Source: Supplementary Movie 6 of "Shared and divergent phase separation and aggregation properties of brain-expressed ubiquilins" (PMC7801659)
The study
The authors compare three closely related human protein quality-control proteins, UBQLN1, UBQLN2 and UBQLN4, using purified fragments, transfected cells and human brain tissue. They ask how each protein assembles with itself and how mobile it is inside the bright spots (puncta) seen in cells.

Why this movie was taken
It is one of a set of live recordings of puncta made in addition to photobleaching-recovery experiments. It shows wild-type human UBQLN4 fused to eGFP, overexpressed by transient transfection, apparently in HEK-293T cells (the line used for the live imaging). The single grey channel is taken to be eGFP: bright means more eGFP-UBQLN4. The view is a very small crop (38 by 38 pixels, 85 frames), so cell outlines may not be visible. Live imaging was on a confocal microscope with a 40x water lens, about 24 h after transfection. The legend gives a scale bar of 2.5 µm, which is hard to make out in the frames. The frame interval of this movie is not stated, nor whether any laser bleaching was applied.

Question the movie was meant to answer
How do neighbouring eGFP-UBQLN4 puncta in a living cell behave over time in number, shape, size and position?

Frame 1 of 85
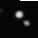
EGFP-UBQLN4 in this cell is concentrated in discrete puncta, and the movie asks whether these behave as exchanging, fusing bodies or as fixed deposits. From other work, ubiquilins are shuttle factors: an N-terminal UBL domain docks on the proteasome, a C-terminal UBA domain binds ubiquitin, and the STI1 domains between them bind hydrophobic clients and the protein's own internal segments. Many weak contacts of this kind can condense a protein into droplets; UBQLN2 does so most readily of the family [PMC13083928], and overexpression, as here, would favour assembly. Liquid-like puncta should round up, fuse and relax when they touch, whereas gel-like or aggregated ones should keep their shapes or stick without merging.

At the start, two separate puncta lie close together, with a dark gap between them. The larger, brighter one is nearly round and the smaller, dimmer one slightly oval; if the white bar at the edge is the full 2.5 µm scale bar, they are about 0.9 and 0.7 µm across, so blur limits what their outlines can tell us, most of all for the smaller. A third, faint punctum at the margin is probably out of focus or cut off. The dark surroundings suggest much less dilute UBQLN4 than in the puncta, though display contrast may hide it. Roundness fits a liquid, but one frame cannot establish it.

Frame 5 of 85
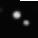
The two eGFP-UBQLN4 puncta move independently, so they are probably separate bodies suspended in the cytoplasm and not parts of one rigid deposit. The larger punctum shifts steadily away from its neighbour, by roughly 0.3 µm if the bar is the full 2.5 µm, while the smaller one only jitters back and forth. Stage drift or movement of the whole cell would have carried both together. The likely drivers are thermal motion and the jostling of a cytoplasm stirred by motors and cytoskeleton; so short a track cannot separate these from directed transport.

The gap between them stays dark and widens slightly, so they have not touched, and their ability to fuse remains untested. Both keep about the same size and brightness, with no sign of net UBQLN4 transfer, although molecules could exchange in balance unseen. The smaller punctum's initial oval shape did not persist, so it was probably sampling noise or slight motion, not a fixed form. The faint marginal punctum dims a little, probably by leaving focus.

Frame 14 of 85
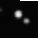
The two eGFP-UBQLN4 puncta are now wandering back toward each other but have not touched, so fusion is still untested. Their centres first stay about as far apart as before, then close from roughly 1.7 to 1.5 µm if the bar is the full 2.5 µm. The larger punctum makes most of its move late in the interval, and the smaller one then steps closer at the end. This reversal weakens the earlier hint of steady drift and fits random jostling in the cytoplasm better than sustained transport. Nothing here shows attraction between them, since a random path would also bring them close at times.

The narrow gap stays dark, with no visible bridge of UBQLN4. The larger punctum ends slightly brighter and its outline wavers between frames, but without clear growth this more likely reflects focus and sampling than recruitment or deformation. The marginal punctum brightens again, which supports the idea that it moves in and out of view rather than dissolving.

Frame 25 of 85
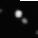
The two eGFP-UBQLN4 puncta now jostle as close neighbours without joining, so proximity alone has not produced fusion. Their spacing fluctuates and ends at its closest so far, about 1.3 µm between centres if the bar is the full 2.5 µm. A dark, narrow gap still separates their blurred edges, so surface contact has not been shown and their ability to fuse remains untested.

The smaller punctum dims and looks more diffuse, partly recovers, then dims again. Repeated shifts in depth explain this better than loss of UBQLN4, since its neighbour shows no matching gain. It ends oval, with its long axis pointing roughly toward the larger punctum, but its outline varies enough between frames that this cannot be read as stretching or attraction.

Another punctum appears late at the opposite margin, cut off by the edge. It most likely moved into view from elsewhere in the cytoplasm; new condensation there cannot be excluded.

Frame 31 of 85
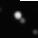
The two eGFP-UBQLN4 puncta have come close enough for their blurred edges to meet, making this the first plausible contact, though not yet a fusion. Their centres close from about 1.3 to 1.0 µm if the bar is the full 2.5 µm, and dim signal replaces most of the dark gap. That signal could be a neck of UBQLN4, but overlapping blur from two bodies, perhaps at different depths, would look the same. The larger punctum briefly bulges toward its neighbour, then looks round again; one frame of this could be motion during scanning.

The smaller punctum dims while the larger shows no clear gain, so a focus shift remains likelier than UBQLN4 transfer, although early draining into the larger body is now possible. Two distinct peaks persist.

The newer punctum moves fully into view, supporting arrival over fresh condensation. It and the smaller punctum shift the same way, perhaps through shared cytoplasmic movement, while the larger takes a different path.

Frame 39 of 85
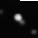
The two eGFP-UBQLN4 puncta are now in probable contact and starting to move as a pair, but they have not coalesced. They stay about 1.0 µm apart at first, then close to roughly 0.85 µm in the last few frames, if the bar is the full 2.5 µm. During that late step both shift in the same general direction, unlike most of their earlier wandering. Adhesion could explain this, but so could local cytoplasmic flow: the marginal punctum ends shifted a similar way, while the more distant one moves differently.

The smaller punctum ends drawn out along the line between them, with continuous signal at the junction. That is what an early liquid neck would look like, but a single frame of overlapping blur or scan motion could do the same. The larger punctum stays nearly round with no lasting growth or brightening, so UBQLN4 transfer is still not shown. A fluid pair should next merge and round up; a stiffer pair might remain a doublet, and an unattached one could separate.

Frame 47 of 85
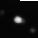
The two eGFP-UBQLN4 puncta stay against each other while their alignment turns, so they behave as a mobile pair that may be merging slowly, but fusion is still not shown. The larger punctum moves about 0.3 µm, if the bar is the full 2.5 µm, and the smaller one shifts less, so it ends up beside a different part of its neighbour's rim, the line between them having swung by roughly 35 degrees. A loosely attached pair turning in the cytoplasm would do this, as would two unattached bodies sliding past at different depths.

The larger punctum is now drawn out slightly toward its neighbour in almost every frame, by about 20%, and this long axis turns with the pair. That persistence goes beyond the earlier single-frame bulge and fits a bridge of UBQLN4 between attached bodies; blurred light from an overlapping neighbour would skew the outline the same way.

The smaller punctum fades unevenly to a faint shoulder. UBQLN4 draining into the larger body could explain that, but both distant puncta also dim, so a focus change may contribute. Bleaching is an unlikely main cause, because the larger punctum keeps its brightness. It also shows no clear gain, though a small addition could be hidden by its brightness.

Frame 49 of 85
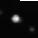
The two eGFP-UBQLN4 puncta travel together while the smaller one survives only as a faint shoulder, which fits a pair that is attached and perhaps merging, though completed fusion is not shown. Both shift about 0.3 to 0.4 µm, if the bar is the full 2.5 µm, more of it in the last step, while their spacing barely changes. Attachment is not required, however: the marginal punctum moves a similar distance the same way and the more distant one follows less far, so shared cytoplasmic flow or cell movement probably carries them all.

The shoulder is still distinct midway, then blends further into the larger punctum's rim. Draining of UBQLN4 into the larger body would do this, as would the smaller one slipping out of focus or behind its neighbour. The larger punctum loses the slight elongation toward its neighbour that it had kept for several frames and becomes nearly round, with its brightest part nearer the shoulder. That could be a fluid body relaxing, but an outline less skewed by a fading neighbour would look the same, and the larger punctum shows no clear growth.

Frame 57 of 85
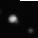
The larger eGFP-UBQLN4 punctum changes shape and then largely recovers, the best sign so far that it may be deformable, while the smaller one still persists as a faint shoulder. The larger body becomes oval, almost two-lobed, mid-interval, with its long axis about 1.4 times its short one, and stays elongated for several frames. Most of that elongation is gone by the end, though it is still slightly oval. A fluid body pulled back by surface tension would do this. A rigid, uneven body turning, two overlapping puncta at different depths, or motion during scanning could also do so.

The long axis lies oblique to the line to the smaller punctum, by about 45 degrees, so this is not simply a neck forming between them. The shoulder stands out most clearly while the larger body is elongated, then settles closer against its rim, which argues against fusion having been complete earlier. The larger punctum ends slightly broader but with a dimmer peak, which could be focus rather than UBQLN4 gained from its neighbour. The pair still travels together, by about 0.4 µm if the bar is the full 2.5 µm, and the distant punctum moves less and in a different direction, making attachment somewhat more likely.

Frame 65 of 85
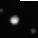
The two eGFP-UBQLN4 puncta now appear as one body, the strongest sign of fusion so far, though overlap in depth is not excluded. The larger body finishes rounding up in the first frame, while the smaller punctum is drawn out beside it like a tapering tail; by about frame 61 the tail is gone and a single compact, roughly round body remains. A fluid droplet absorbing the last of its neighbour and relaxing would do this.

The body then brightens while the distant punctum does not. Its peak only returns to its level before contact, which refocusing could explain, but at that matched brightness the body is about 8% wider and gives about 14% more total signal than the larger punctum ever averaged alone. Added UBQLN4 would do this, and the extra is close to what the fading shoulder still held, about a third of the smaller punctum's starting signal. Two bodies overlapping in depth would add their light in the same way.

A faint bump appears late on a different part of the rim and lasts a few frames. It may be the smaller punctum re-emerging after swinging around its neighbour, a deformation, or motion during scanning. If it separates, fusion was not complete. The marginal punctum moves back into view.

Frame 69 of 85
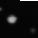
The eGFP-UBQLN4 body stays single and its content evens out, which fits a merged droplet still settling, though it has not become a clean sphere. The late bump neither separates nor grows; it softens into a faint cap on the same side of the rim, making re-emergence of an intact smaller punctum less likely. The bright zone opposite the cap fades over successive frames until the interior is nearly uniform, as mixing of UBQLN4 inside a fluid body would produce.

Defocus is a strong alternative: the peak and total signal fall while the outline broadens modestly, and the distant punctum dims by about a third and blurs too. The marginal punctum brightens meanwhile, so bleaching cannot be the whole cause. With focus changing, the further broadening here cannot be counted as added material; flattening or two bodies overlapping in depth would look similar.

The body moves about 0.35 µm, if the bar is the full 2.5 µm, roughly in step with the marginal punctum, while the distant one barely shifts, suggesting local cytoplasmic flow.

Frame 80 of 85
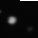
The eGFP-UBQLN4 body remains a single, compact unit and becomes rounder, which favours completed fusion over two puncta briefly overlapping. The faint cap fades, and no smaller punctum re-emerges while the body shifts only about 0.15 µm overall, if the bar is the full 2.5 µm. Surface tension rounding a fluid droplet would do this; a stably attached partner hidden above or below it remains possible. Slight angularity late on is within the usual frame-to-frame wavering.

The body brightens sharply midway, most strongly on one side, then returns to a dimmer, more even signal. That reversal suggests focus shifts and weakens the previous note's reading of the evening-out as UBQLN4 mixing. While briefly near its original brightness, the body is again wider, by about 8%, and gives about 12% more signal than the larger punctum alone before contact, so the size gain returns when focus does.

The distant punctum dims and moves about 0.4 µm toward the body, most of it in the last step and probably while leaving focus, but stays well separated. The marginal punctum stays at the edge of the view, partly cut off.

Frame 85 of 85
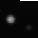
The eGFP-UBQLN4 body ends the movie as one compact, roughly round punctum, with no smaller partner re-emerging, so fusion remains the likeliest outcome of the earlier encounter. Full merger is still not proved: the body ends slightly wider than the original larger punctum but clearly dimmer, so the signal gain seen earlier in focus cannot be confirmed here, and a hidden attached partner would look much the same. A small nub and uneven brightness appear at the end, but these are within its usual frame-to-frame wavering.

The body and the distant punctum wander independently. Their centres close from about 2.7 to 2.3 µm, if the bar is the full 2.5 µm, then return to about 2.7 µm, which fits random jostling and shows no sustained attraction. The distant punctum stays faint but visible, so it has not dissolved or left focus completely.

Overall, the UBQLN4 puncta are mobile and probably able to coalesce slowly, with some fluidity likely. The unstated frame interval prevents any estimate of viscosity, and shape alone cannot reveal molecular exchange.

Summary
UBQLN4 is a shuttle factor; from other work, its relatives bind ubiquitin and proteasomes and self-associate through many weak contacts [PMC13083928]. Overexpressed eGFP-UBQLN4 here concentrates in puncta, the central two about 0.9 and 0.7 µm across if the bar is the full 2.5 µm. These two wander independently in frames 1–14, probably jostled by the cytoplasm, and are close neighbours by frame 25. Their blurred edges meet around frame 31. From about frames 39 to 57 they mostly move as a pair, while the smaller one fades to a shoulder on the larger (frame 47). The larger body leans toward its neighbour through frames 40–48, then becomes oval in another direction from frame 50 and is round again by frame 58. The shoulder is lost by about frame 61, leaving one body with a faint bump (frame 65) that fades by frame 80. This body stays single to frame 85, dimmer than at the start, probably from focus or bleaching. No frame interval is given, so these times cannot be converted to seconds.

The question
The movie answers partly. The puncta are mobile: they drift, approach and probably coalesce, and the close pair becomes one visible body (frames 1, 25, 47 and 65). No splitting is seen. Shape is mostly round, with deformation and recovery in frames 50–58, which suggests some fluidity. Size shows a small gain: when the single body is as bright as the larger punctum was before contact (frames 62–65), it is about 8% wider and gives about 14% more signal. Adding the whole smaller punctum would widen it by roughly 12% and add some 45% more signal, so the gain supports fusion but recovers only part of the smaller punctum's starting light. Overlap in depth or stable attachment remains possible: in a sister recording of UBQLN4 puncta, a body that looks compact for several frames later pulls apart into two. The other two puncta stay separate and vary in brightness, probably through focus. Shape and position alone cannot show molecular exchange; for the related UBQLN2, appearance does not separate liquid-like condensates from stable aggregates [PMC10933299].

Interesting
1. The puncta stay in apparent contact for about 30 frames before becoming one, and no strongly stretched body forms along the line between them, unlike sister recordings of UBQLN1 and UBQLN4 puncta. This could mean viscous contents, a surface that resists merging, or an encounter partly in depth; confidence is low to moderate, since overlap could mimic contact. Fast 3D imaging with a known interval would test it; in purified droplets, fusion time grows in proportion to radius [PMC8514506].

2. The smaller punctum loses about two-thirds of its signal before and during contact, and the larger gains visibly only after the shoulder disappears, by about what the shoulder still held. Focus change probably explains the earlier loss, but UBQLN4 might leave through the dilute pool or drain across the contact. Confidence in transfer is low to moderate. Photoconverting one punctum and tracking total intensity through the volume would distinguish these.

3. The pair and the marginal punctum shift together at times (frames 47–49), while the distant one follows less. Local cytoplasmic flow or a shared tether, such as cytoskeleton or ER, could explain this. Confidence in the shared motion is moderate, in any tether low. Co-imaging ER and microtubules, with nocodazole treatment, would test it.

